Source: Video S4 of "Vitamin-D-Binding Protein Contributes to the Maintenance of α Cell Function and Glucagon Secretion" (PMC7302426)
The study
The authors use mice lacking DBP in the whole body (DBP−/−) and human pancreas sections to ask what DBP does in islet α, β and δ cells. DBP carries vitamin D metabolites and also binds monomeric actin.

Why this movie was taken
To record δ cell activity. An isolated mouse islet, here DBP−/−, was loaded with the calcium dye Fura2 and imaged on a spinning disk microscope (10x air objective), first at 5 mM glucose and then after a switch to 17 mM. One cropped islet is shown in greyscale, as a single panel. Traces in the paper use the 340/385 nm ratio; whether the movie shows this ratio or one channel is not stated. No cell-type marker is shown. Playback is 40 frames per second; frame interval, real duration, scale and the moment of the switch are not given.

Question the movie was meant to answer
Which cells in the islet show calcium activity at 5 mM glucose, and how does activity compare before and after the change to 17 mM?

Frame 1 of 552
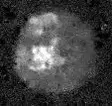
An isolated mouse islet is a small organ of electrically active endocrine cells: mostly insulin-secreting β cells, with α cells (glucagon) and sparser δ cells (somatostatin), typically nearer the mantle in mice. In β cells, glucose metabolism raises ATP, closes KATP channels and opens voltage-gated calcium channels, and the calcium that enters triggers secretion. Gap junctions link β cells, so they normally fire together above roughly 7 mM glucose. Mouse δ cells can already be active near 5 mM, and α cells can also fire there. This islet lacks DBP, which carries vitamin D metabolites and binds monomeric actin; the switch to 17 mM will test how its cells respond to glucose.

At this presumed 5 mM start, the Fura2 signal is very uneven. A compact interior patch is brightest, a second patch lies at one edge, and the opposite half is uniformly low, as expected of resting β cells. The interior patch probably spans several cells, so it could be a locally active β-cell group rather than scattered δ cells. It could equally be damaged cells holding high calcium or, if this is a single channel, heavier dye loading. One frame cannot separate these; changes over time will show which cells are really active.

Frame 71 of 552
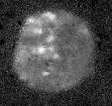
The interior group is falling back toward resting calcium in stages, which exposes smaller units active on their own schedules. Its lower part fades first, by about frame 24, while its main part declines slowly and smoothly. Neighbouring spots hold or brighten meanwhile, so bleaching or uneven dye loading alone cannot explain the loss, and irreversible damage is unlikely for the cells that recovered. A coupled β-cell cluster ending a long bout of calcium entry, as channels close and pumps clear the ion, would fit.

Other cells spike. One small cell below the group fires about six separate times (near frames 6, 16, 29–38, 52, 61 and 70), rising within a frame or two and decaying over several, as expected when channels open suddenly and pumps clear the calcium more slowly. Another cell, between the group and the bright edge cells, begins its own bouts at about frame 38. Such intermittent, unsynchronised spiking suits δ or α cells at 5 mM, though without a marker single β cells remain possible. The steadily bright edge cells could still be damaged or heavily loaded. Most of the islet shows no coordinated wave, so nothing yet indicates a response to 17 mM.

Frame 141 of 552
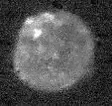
Activity is moving between cells rather than spreading through the islet as one coupled wave. The main interior group keeps losing calcium gradually and is nearly at resting level by frame 141. Its neighbour toward the edge cells behaves differently: it fires repeated bouts until about 107, is silent at 118, fires again from 125 and has decayed by 141. The small cell below the group is silent from about 75, then fires several times between 122 and 136, and a cell on the group's inner border pauses near 112 and resumes at 115.

A site just inside the bright edge cells jumps within one frame at 113 and stays high; its active area also widens inward, probably because an adjoining cell has joined in. A single small cell in the quiet half fires first at 86, again at 97, and then in quick succession from 114 to about 138. Repeated brief spikes of this kind suit a δ or α cell, but an isolated β cell is possible. The quiet tissue brightens slowly throughout, but so do the empty surroundings, so this may be drift rather than calcium. No synchronous rise occurs, so a β-cell response to 17 mM is still not evident.

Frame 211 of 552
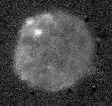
The islet still runs on separate, local bouts of calcium entry. The site just inside the edge cells keeps calcium high through 199. The intermittent cell beside it is silent at 153, fires in bouts from 163 to about 199 and is silent again by 211. The solitary cell in the quiet half spikes four more times between 145 and 171, then stops. The small cell below the interior group, which was spiking from the start, fires once near 150 and again from 188 to 200, and the cell on the group's inner border is active near 200–206. These different schedules suit δ or α cells, or poorly coupled β cells, and still argue against a coupled β-cell response.

From about 204 to 211 calcium signal falls almost everywhere, including the quiet tissue and edge cells, by roughly a sixth on average. The surroundings do not dim with it, which argues against a loss of illumination; a focus shift is harder to exclude. This could be the early dip that follows a glucose rise in other islet work, when β-cell ATP drives SERCA to pump calcium into the ER before KATP closure lets calcium in. A switch to 17 mM is only a guess unless a broad rise follows.

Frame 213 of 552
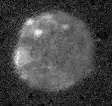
A group of neighbouring cells at the mantle has begun calcium entry together, the first clearly multicellular rise after the general dimming at 211. The group brightens slightly at 212 and strongly by 213, most at the islet's outer rim, and it covers several times the area of the single-cell-sized spots. Its fairly sharp inner border suggests that excitation has stopped there for now. Gap-junction-coupled β cells would behave this way: once a few depolarise, current spreads to their neighbours and opens their voltage-gated calcium channels.

A separate small cell in the quiet half also fires at 213, with silent tissue between it and the group, so no wave links the two. It could be a δ or α cell, or a lone β cell.

A local rise straight after the dip makes early β-cell responders to 17 mM glucose more plausible, but the rest of the islet is still low. Spontaneous local activity remains possible until more tissue joins.

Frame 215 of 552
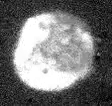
The islet's β cells have now launched a coordinated calcium response, almost certainly to 17 mM glucose. From the mantle group that started at 213, high calcium extends along the rim in both directions by 214 and takes in the formerly quiet lower tissue. By 215 the active mantle is continuous on that side and has widened inward. Closing KATP channels probably bring these cells near threshold, and gap-junction current then recruits their neighbours. This makes the dip at 211 more likely to be the pre-response ER calcium uptake.

The opposite rim rises at 214 and strengthens by 215, with dimmer tissue separating it from the main region, so it is either a second initiation site or was reached through cells outside this plane. The core brightens only modestly, perhaps through later recruitment, poorer dye loading or stray light.

One roughly cell-sized spot stays low inside the active tissue. It lies where the small cell below the interior group was spiking until about 200, so it is probably that living, dye-loaded cell, sitting outside the β-cell network: an α or δ cell is likelier than a dead or unloaded one. Saturation now hides any δ-cell activity in the brightest tissue.

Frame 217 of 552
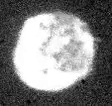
The β-cell response is now moving from the mantle into the core, so most of the islet in this plane has joined. Part of the core's modest signal at 215 was indeed late recruitment: one small interior spot grows into a compact, sharply bounded active patch at 216 and is larger still at 217. A thin, narrowing band of dimmer cells separates this patch from the main region, so it probably fired from its own low-threshold cells or was reached out of plane.

The opposite rim group also widens and spreads along the mantle, nearly meeting the main region at its lower end by 217. Such multi-site filling suits cells that all sense high glucose but reach threshold at slightly different times, with gap junctions pulling in the laggards.

One mantle sector and the deeper tissue beside the core patch brighten less, perhaps from slower depolarisation or weaker coupling or dye loading. The low spot within the active tissue shrinks, possibly only through neighbouring glare, so its identity stays open.

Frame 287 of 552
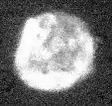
The coordinated β-cell response peaks, holds as a plateau, and then begins to dip and rebound. Recruitment continues more slowly than the initial rise: by 229 most of the islet is high, and by 252 the core patch has joined the opposite rim, so much of the dim tissue beside it was simply late. The upper mantle sector loses calcium from about 252 and flickers. Between 272 and 276 calcium slips across the core, the upper sector and the interior around the earlier low spot, then rebounds by about 281. From 284 it slips again and is still falling at 287. Much of the mantle remains high throughout, although saturation could hide a partial fall there.

Sustained depolarisation brings calcium in, then calcium-activated potassium channels, channel inactivation and pumps probably lower it; mantle cells that stay depolarised may re-excite the rest through gap junctions. The slow fall and quick, shared rebound show that many cells still act together, and they are the first sign of oscillation on the plateau.

The low spot matched its neighbours at 240–252 before reappearing, so either that cell was briefly active too or glare masked it.

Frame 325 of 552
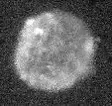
The first-phase β-cell response rebounds once more, then ends across the mantle. By 291 the slip that began at 284 has taken most of the core low and left the opposite rim and lower mantle partly down. Calcium then surges back from 292 to 297 in the lower mantle, opposite rim and core patch, while the upper sector stays low. From 298 it falls again, and by 306 most of the mantle has lost calcium almost together, declining more slowly afterwards. The cells probably repolarise as a coupled group, closing their calcium channels while pumps clear the ion; cells still depolarised at 291 may have restarted the others, and by 306 too few remain to do so.

One mantle flank falls last, leaving a few edge cells and a compact inner site high at 325; that site is probably the one active before the response. A small site deeper in the tissue is also high at 299–300. The solitary cell that spiked before the response fires briefly at 304 and again near 321, while its neighbours are quietening, so it keeps its own schedule and is probably not part of the β-cell network. The opposite rim rises locally by 319, so some cells there have become active again.

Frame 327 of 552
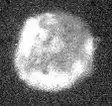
The β cells fire together again, the first coordinated pulse after the initial response, so high glucose still keeps them near threshold. Calcium is almost unchanged at 326, then by 327 it jumps in the mantle flank beside the persistent inner site, along the lower mantle and at the opposite rim, with a weaker rise in the core. The first response took several frames to spread from one mantle group, whereas these groups rise within a single frame interval, too fast to show which led. Probably potassium currents that ended the first phase have faded, letting already primed cells reopen their calcium channels together, with gap junctions tightening the timing.

The upper mantle sector, which dimmed early in the first response, stays low, and dimmer tissue separates the two largest active regions. A roughly cell-sized notch beside the lower mantle also stays low and may be the earlier low spot. One pulse does not yet establish a regular oscillation.

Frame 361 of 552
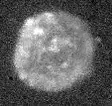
The second β-cell pulse becomes nearly islet-wide and then ends, far sooner than the first response. By 333 high calcium fills the mantle and most of the core, and even the upper mantle sector, low at 327, is partly recruited. The interior band and upper sector fall first, by 338, while the mantle holds; by 344 most of the mantle has dropped too, with the flank by the inner site last. Potassium currents probably repolarise the coupled cells while pumps clear the calcium, and weakly recruited cells drop out earliest.

The low spot stays dim at 333 and 338 but blends with its resting neighbours by 350, which suits a dye-loaded cell outside the β-cell network, perhaps an α cell.

The inner site remains high after the pulse, so it follows its own schedule. At 361 a core group and two small interior spots become active while the mantle stays low. These could be δ cells, or β cells starting early towards another pulse.

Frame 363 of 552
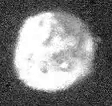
The β cells begin a third coordinated rise about 35 frames after the second, which supports repeated calcium oscillations in high glucose, though two intervals are needed to judge regularity. This time the order can be read: the mantle flank around the inner site and much of the lower mantle jump by 362, then activity extends inward and along the lower mantle, and the opposite rim strengthens at 363. Gap-junction current probably recruits these later cells, although their own slower return to threshold would look similar. The upper mantle sector stays low, again the most reluctant.

The core group and one of the small interior spots active at 361 strengthen as the pulse builds, so early-firing β cells now seem more likely there than δ cells. They did not evidently start it, since dimmer tissue partly separates the core group from the flank at 362.

The earlier low spot probably reappears, and a second roughly cell-sized one shows within the flank. Both could be uncoupled α or δ cells.

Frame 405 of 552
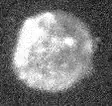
The third β-cell pulse is brief like the second, and a fourth appears to be starting, so calcium oscillations in high glucose are now well supported. At 370 the flank and lower mantle are still high and the opposite rim is stronger, while the upper sector has joined only partly. Most of this tissue is low again by 377, probably through coupled repolarisation, with part of the flank slowest to clear.

Between pulses several cells keep their own schedules. Two that spiked before the glucose response do so again: the intermittent cell between the core and the inner site fires near 382 and 393, and the solitary cell fires near 393 and 398. Marked δ cells in other mouse islets fire irregularly at 3 mM and carry on at 7–11 mM, but most marked α cells there were not lastingly silenced either (PMC5026721), so δ is the better guess rather than an identification. A core cell or small group beside the intermittent one stays mostly active.

The small interior spot that I favoured as an early β cell fell with the third pulse and fired alone near 383 and from 393 to 403, so a poorly coupled β cell or a δ cell fits. By 405 the flank is high and the rest of that side is rising. The onset spacing, about 35 then roughly 40 frames, is only approximately regular.

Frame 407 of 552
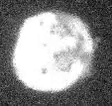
The β cells complete the start of a fourth pulse, which spreads from one side of the islet to the other. The mantle flank looked highest at 405, but it began from a higher calcium level; measured from their own levels at 404, the flank, the lower mantle beside it and the adjoining interior all start rising within the same frame interval. The opposite rim, the far lower rim and the upper sector follow most of a frame later. The pulse therefore begins across a broad mantle-side region, and the movie does not show that the flank alone paces it. Gap-junction current probably triggers far cells that are already close to threshold.

The opposite rim rises across a dimmer band, so local firing or an out-of-plane route both remain possible. The upper sector fills late and unevenly and a deep interior patch rises only weakly, probably through weaker coupling.

The lower and flank low spots return at their earlier sites. The lower one is where a cell spiked before the response, which supports a cell outside the β-cell network, perhaps α or δ; the cell on the former interior group's inner border, another early spiker, is also a small low spot now. A third, interior spot has nearly vanished by 407, so it may simply be a late joiner.

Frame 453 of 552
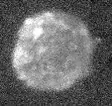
The β cells extend the fourth calcium pulse with a second surge, then return to a quiet phase. By 415–416 calcium has fallen through the interior beside the lower low spot and around the core group, while the flank and lower mantle stay high. Within about two frames the interior is high again, and the opposite rim strengthens. The first repolarisation was probably incomplete, so still-depolarised mantle cells could re-excite the interior through gap junctions; an early, separate fifth pulse is also possible. By 430 most tissue has fallen together, and the decline slows through 445 as pumps probably clear residual calcium.

While the β cells rest, cells that spiked before the response spike again. The one on the former interior group's inner border fires repeatedly from about 425 to 445, and the one at the lower low spot fires between 445 and 452. The latter was low in each pulse and active between them, so it is alive, dye-loaded and outside the β-cell rhythm; activity at both glucose levels favours δ over β. The third low spot also fires alone near 429, so a late-joiner reading now looks weaker.

The inner site stays near the top of the display range, so any link to the pulses is hard to judge. By 453 the flank edge, part of the upper sector and a rim spot rise slightly, perhaps approaching threshold.

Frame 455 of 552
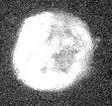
The β cells fire another coordinated calcium pulse, again spreading from the flank side of the islet. At 454 calcium is high around the inner site and in the adjoining edge group, where the slight rise at 453 was evidently an approach to threshold. Measured from their own resting levels, however, the lower mantle and adjoining interior rise in the same frame interval as the flank, while the opposite rim, far lower rim and most of the upper sector start about half a frame later and are rising strongly by 455. The repeated direction suggests that this side is nearer threshold, and gap-junction current probably tips primed neighbours over. The flank's raised resting calcium makes it look further ahead than it is.

The opposite rim and a deep interior patch rise beside dimmer tissue, so late local firing or an out-of-plane route both remain possible.

Major onsets are now about 35, 43 and 49 frames apart. The prolonged fourth pulse may have lengthened the last interval, so steady slowing is unproven. The lower low spot returns where a cell was spiking only a few frames earlier, consistent with a δ or α cell outside the β-cell network, while the flank spot is almost lost to saturation.

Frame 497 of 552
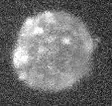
The β cells produce a second two-surge pulse, bring almost the whole islet plane into it, then let calcium fall together. The opposite rim and much of the lagging upper sector fill in by 460. Calcium then slips to a low at 464 in the interior around the low spot, the deep interior and the upper sector, while the mantle stays high, and surges back by 466–468. As in the fourth pulse, mantle cells that stay depolarised probably re-excite the interior through gap junctions. From 469 most tissue drops sharply, then declines more slowly as pumps probably clear residual calcium. The second surge helps explain why this pulse outlasts the third.

The flank fades later, by 483–490, and the inner site dims only slightly. The deep patch shrinks to a roughly cell-sized spot, nearly silent at 490 and active again by 497 while its neighbours rest. Two cells that spiked before the response fire again: the intermittent cell near the core at about 483 and 490, and the cell at the lower low spot at about 484–487. That cell was dim at 469 amid saturated tissue, so it again fires between β-cell pulses, not with them, as a δ cell might. A flank edge group is strong at 490–497 and the opposite rim rises from about 491, possibly approaching another pulse.

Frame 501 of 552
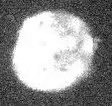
The β cells fire the next coordinated calcium pulse, this time with no clear leader on the flank side. Little changes at 498. By 499 the flank around the inner site and the left-behind edge group are joined in one high-calcium zone, but both started high; from their own levels at 498, the lower mantle and adjoining interior rise at least as early. By 500 the lower mantle and much of the interior are high, and at 501 the front still creeps inward. Primed cells probably reach threshold almost together, with gap junctions tightening the timing.

The opposite rim had been climbing before 498 and rises almost with the rest at 499, across dimmer tissue, so local firing there now looks likelier than late recruitment, though an out-of-plane route remains possible. The deep spot's neighbours join it by 500–501, linking it to the active interior, which favours a poorly coupled β cell over a δ cell. The upper sector lags again.

This onset comes about 45 frames after the last, following 35, 43 and 49, which weakens the idea of steady slowing. The lower and flank low spots persist, still consistent with cells outside the β-cell network.

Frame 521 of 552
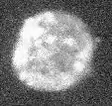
The β cells produce a two-surge pulse and then repolarise in stages. Calcium is nearly islet-wide by 504, slips in the interior, upper sector and around the opposite rim at 507–508 while the flank and lower mantle stay high, then surges back by 511. The fourth and fifth pulses had the same shape, so I favour a second surge within one pulse over a separate event. Mantle cells that remain depolarised probably re-excite the interior through gap junctions. The surges also differ in membership: the band beside the opposite rim lags at 504 but is largely recruited at 511 and still high at 514, which argues against a brightness flicker.

The interior and upper sector fall first by 514, the lower mantle by 518–521, and much of the flank stays high. The deep spot, a core site and a rim spot also remain active, probably poorly coupled β cells or δ cells. The flank low spot vanishes at 504 and 511, so late recruitment or glare now rivals my uncoupled-cell reading for that spot.

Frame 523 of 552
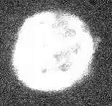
The β cells fire together again, before the last bout has fully ended. With the flank still high at 521, calcium jumps by 522 through the interior, lower mantle and opposite rim. By 523 it fills much of the band beside that rim and of the usually late upper sector. Allowing for the slowly brightening surroundings, the recruited area is large but no greater than at the peaks of the first response or the last two pulses. The staggered filling argues against a simple brightness step.

The onset comes only about 23 frames after the last major one, so this may be a third surge of the same bout: flank cells that never repolarised probably re-excited their neighbours through gap junctions. Mixed fast and slow oscillations are known in other mouse islets. A new depolarising stimulus could also restart the cells, but none is stated.

The deep spot expands and merges with its neighbours, again favouring β cells. The lower low spot persists, still suiting a cell outside the β-cell network, while the flank spot almost vanishes; saturation hides relative amplitudes.

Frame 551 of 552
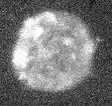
The β cells surge once more, then repolarise in stages. Calcium slips at 528–530 in the band beside the opposite rim and in the upper sector, then nearly fills both by 532, reaching about the same extent as the peaks at 511 and 526. This repeated dip and recovery, with the flank still high, supports one prolonged bout re-excited by depolarised flank cells. The interior and upper sector fall first by 537, most mantle by 542, then the decline slows as pumps probably clear residual calcium.

By 551 the flank has split into the persistent inner site and separate edge groups. The deep spot falls until about 548 and then fires again. The small interior cell firing near 549–551 is the solitary cell that spiked before the glucose response, so it is active at both glucose levels, as expected of a δ cell. The lower low spot almost vanishes at 532, probably in surrounding glare, but it too marked a cell that spiked before the response and between later pulses.

Overall, scattered spiking, presumably at 5 mM, gave way to coordinated β-cell oscillations, presumably at 17 mM, while a few cells kept spiking on their own schedules. They are good δ-cell candidates, not proven ones without a marker.

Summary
An islet's β cells turn glucose metabolism into calcium entry: ATP closes KATP channels, the membrane depolarises and calcium channels open, while gap junctions couple neighbours. In this DBP−/− islet, small groups and single cells were active on separate schedules from frame 1 to about 203. After a general dimming at 204–211, possibly ER calcium uptake, a mantle group fired at 213. Activity spread along the mantle and into the core by 217–252. The plateau then dipped and rebounded (276–282, 291–297) before most of the mantle fell at 298–306.

Shorter coordinated pulses followed, with major onsets near 327, 362, 405, 454 and 499. Potassium currents probably ended each one. Later pulses had two or more surges: 416–420, 464–468, then 508–511, 522 and 532 in the last bout, which fell by 542. Peak recruitment in later pulses was about that of the first response. Throughout, a few small cells kept spiking on their own schedules.

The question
The movie answers this partly. Presumably at 5 mM, activity is confined to the interior group, the inner flank and edge sites, and at least four small cells that spike repeatedly: one below the group, one between it and the edge cells, one on its inner border and a solitary cell in the quiet half (frames 6–206). Most tissue stays quiet. Presumably at 17 mM, most of the plane responds and then oscillates (213–252, 327–333, 455, 532). The contrast is clear, but the switch is inferred.

All four small cells also spike between β-cell pulses (for example 304, 382, 393, 425–452, 484, 549). Activity at both glucose levels is the pattern expected of δ cells. They are candidates only: in other mouse islets marked δ cells stay active across glucose levels, but most marked α cells were not lastingly silenced at 11 mM either (PMC5026721), and saturation hides spikes during pulses. Resting calcium between pulses looks higher than at frame 1, but the background brightens too.

The companion wild-type islet shows the same dip before its response and also about four spiking sites at 5 mM. It then oscillates faster, about every 10 frames, without returning to rest. One islet of each genotype, with unknown frame intervals, cannot show an effect of DBP loss.

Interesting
1. Cells that spike at 5 mM lie outside the β-cell rhythm. Two of them, below and on the inner border of the interior group, appear as low spots inside the active tissue in most pulses and fire between pulses. The match in place is fairly certain; calling them δ cells is a guess. Somatostatin and glucagon staining of the same islet, unsaturated ratio traces, and adrenaline or glutamate to separate α from δ cells would test it.

2. The plateau and late pulses break into surges, with partial repolarisation and quick re-excitation (276–282, 291–297, 416–420, 464–468, 508–511, 530–532). Mantle cells that stay depolarised may restart the interior, or fast oscillations may ride on slow ones. The surges are clear, their cause is not. Faster unsaturated imaging with voltage recording and gap-junction block would help.

3. The first response starts in one mantle group (213), and several later pulses reach the opposite rim and upper sector last (405, 454). The flank looks like a leader because its resting calcium is high, but the lower mantle rises with it, so a flank pacemaker is not shown. Elsewhere, first responders are distinct from the cells that lead later oscillations (PMC9506623), and leaders lie at the periphery and shift between oscillations (PMC11820133). Faster three-dimensional imaging, then ablating the group that fired first, would show whether it matters.

